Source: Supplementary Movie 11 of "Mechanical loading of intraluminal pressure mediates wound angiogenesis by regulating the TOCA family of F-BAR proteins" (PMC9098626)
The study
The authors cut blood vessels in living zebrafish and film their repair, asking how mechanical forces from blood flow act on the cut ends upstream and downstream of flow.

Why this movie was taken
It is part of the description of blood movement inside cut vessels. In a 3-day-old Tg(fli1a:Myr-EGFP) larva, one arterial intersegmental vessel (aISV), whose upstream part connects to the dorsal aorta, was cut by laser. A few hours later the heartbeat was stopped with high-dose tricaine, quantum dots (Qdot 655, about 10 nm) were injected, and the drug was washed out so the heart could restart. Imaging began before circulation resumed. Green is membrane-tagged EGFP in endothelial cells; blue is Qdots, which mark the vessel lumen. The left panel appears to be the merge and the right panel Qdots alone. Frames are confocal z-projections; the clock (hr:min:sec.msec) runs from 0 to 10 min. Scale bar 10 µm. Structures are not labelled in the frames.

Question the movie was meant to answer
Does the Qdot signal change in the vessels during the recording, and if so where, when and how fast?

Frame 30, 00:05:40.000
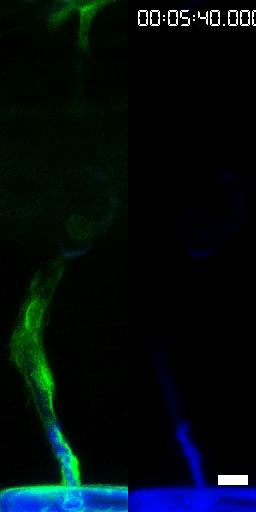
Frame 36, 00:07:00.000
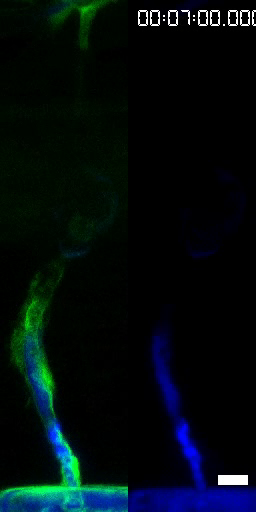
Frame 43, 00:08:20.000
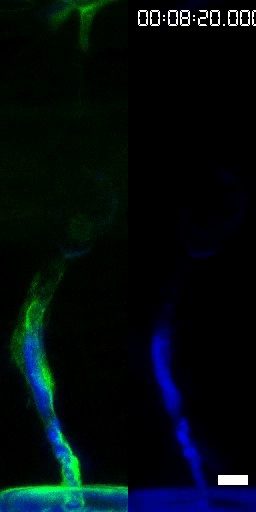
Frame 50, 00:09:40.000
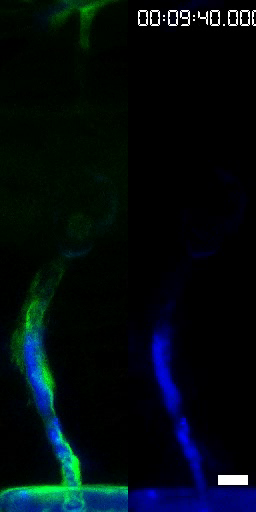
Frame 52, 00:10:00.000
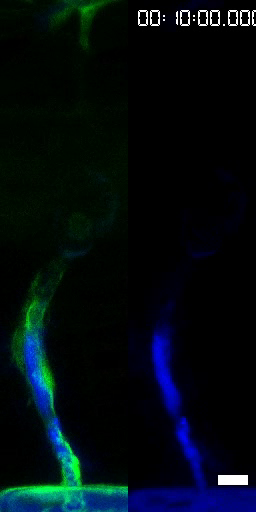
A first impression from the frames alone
The bright tracer column stops at an oval membrane outline, suggesting a cellular plug or collapsed distal lumen. Frames: the bright Qdot column ends near 53-56 µm and stays there while the segment behind it brightens. An oval loop of Myr-EGFP, present from the first frame, begins at about this level. Beyond it only a weak haze creeps toward the tip, reaching about 70 µm by 9:40. Inference: the loop may outline an endothelial cell body around its nucleus, a vacuole, or a folded lumen end, leaving only a thin channel past it. The functional end of the pressurised lumen would then lie about 20 µm behind the anatomical tip, so the leading endothelium would sit in front of the plasma column rather than around it.

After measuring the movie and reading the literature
Tracer column fades at an endothelial outline before tip
In one cut zebrafish artery the bright tracer column tapers off 10-13 µm short of the tip its authors marked, where a bright membrane outline begins, but tracer keeps seeping further, so a complete plug is unlikely and whether the lumen there is thin, partly collapsed or just slow to fill is untested.

What the claim needs most, the identity and depth of the outline, cannot be tested here: there are no nuclear or junction markers and no optical sections. A kinetic fit that might have separated a thin lumen from a barrier did not do so.

What is seen, in 1 stump: after flow restarts, Qdots enter from the aorta, pause at a narrowing about 24 µm along, then fill a wide segment ending near 53 µm. Its half-maximum moves only from 51.9 to 53.3 µm between frames 31 and 52 while the segment behind brightens about sixfold. A stable Myr-EGFP outline, present from the first frame, spans roughly 54-65 µm, so the column ends at its proximal margin.

"Stops" is too strong. The end is a taper about 6 µm long. Tracer appears within the outline from about 6:00, and its ratio to the column climbs from 0.02 to 0.16, still rising at the end. At the 24 µm neck the column also seemed to end for a while, yet the segment beyond later equalled the one before. A temporary bright end is not evidence of a plug.

My preferred reading, at about 45%, is an endothelial cell body, probably its nuclear region, that leaves little lumen. Green stays strong at the outline where Qdot falls four- to sevenfold, so simple defocus is unlikely. The main rival comes from the source: upstream stumps narrow when tricaine stops flow and re-expand later (Fig. 3g). This larva had just been arrested, so its distal lumen may have been partly collapsed by the procedure.

The 20 µm distance needs correction. The authors put the leading edge just beyond the outline and their Qdot arrow 10.2 µm behind it at 260 s. The gap is drawn but not discussed, and the text says tracer moves to the tip.

It is not general. In Movies 7 and 8, one larva imaged long after injection, the column reaches the rounded tip (0 of 2). Two stumps in Supplementary Fig. 4b,c have gaps of about 3-7 µm. Arrest history, fill time and anatomy are confounded in this comparison.

Lumens interrupted at the nuclear region are known in zebrafish sprouts (PMC4610218) and pruning vessels (PMC4401649). What is left is one unmarked example in an injured stump. That the leading endothelium is shielded from pressure is untested. A longer recording with nuclear and junction labels, and a pre-arrest image, would settle it.

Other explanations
1. Partial collapse from the cardiac arrest itself (about 22%). For: in the source's Fig. 3g the upstream stump's outer diameter 10 µm from the edge falls from about 75% to 52% under tricaine arrest and recovers when imaged about 2 h after restart, and this movie starts before flow returns. It would also explain why Movies 7 and 8 are filled. Against: the proximal lumen filled, and the outline did not visibly change in 5 min; no pre-arrest image.

2. Depth, projection or display (about 13%): a cell over or under the lumen, or the tube leaving the stack. For: green drops to 748 beyond 66 µm, and low values are clipped. Against: green is not clearly reduced at the outline.

3. Nearly sealed lumen or cellular plug (about 10%). For: half-maximum stationary for over 4 min. Against: continued tracer entry.

4. Incomplete diffusion in an evenly wide or gently tapering lumen (about 5%). For: soft taper, signal still rising. Against: the segment at 28-50 µm became uniform while the step stayed.

5. Vacuole or separate pocket (about 5%). For: oval outline with a local maximum at 63 µm; known near branch tips (PMC12304211). Against: a sealed pocket should not fill within minutes.

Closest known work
PMC4610218 (opened), the nearest: in unicellular trunk sprouts plasma inflates transcellular lumens, and 'in many cases' the lumen does not penetrate the region of the prophase nucleus (n=10). Same: plasma lumen ending at a cell-body region. Differs: dividing cells in development; no cut vessel or tracer kinetics.

PMC4401649 (opened): in pruning veins, inflated luminal compartments are separated by a thin bridge of cell body, most likely the nucleus, and nuclei are recognised as bright round membrane outlines. Differs: pruning.

PMC12304211 (opened): tapered lumen tips (50% of 122 retinal vessel tips) and vacuole-like structures near tips. Differs: not injured stumps.

PMC9098626 (source, opened): draws the gap, does not discuss it; also shows stump narrowing during arrest.

PMC11841990 (abstract only): hydrostatic pressure in tip cells.

Left as new: only a single example, in one injured stump, of tracer lagging at a membrane outline.

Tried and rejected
Drift: at most 0.6 µm, rejected as a cause. Saturation: column peaks near 220, rejected. Duplicate frames: 31 distinct time points used. Blur as source of all haze: rejected, given the local maximum at 63 µm and spread to 73 µm. Positive control: the same kind of profile on Movies 7 and 8 shows a column full to the tip.

Measurements that went against my reading: the exchange fit, which I first took to favour a thin open lumen, does not discriminate and depends on display gamma, so I withdraw it; the 66-72 µm fit hit its bound; the column end is about three times softer than its sides, so it is not a sharp stop; base outlines in Movies 7 and 8 reduce Qdot only about twofold.

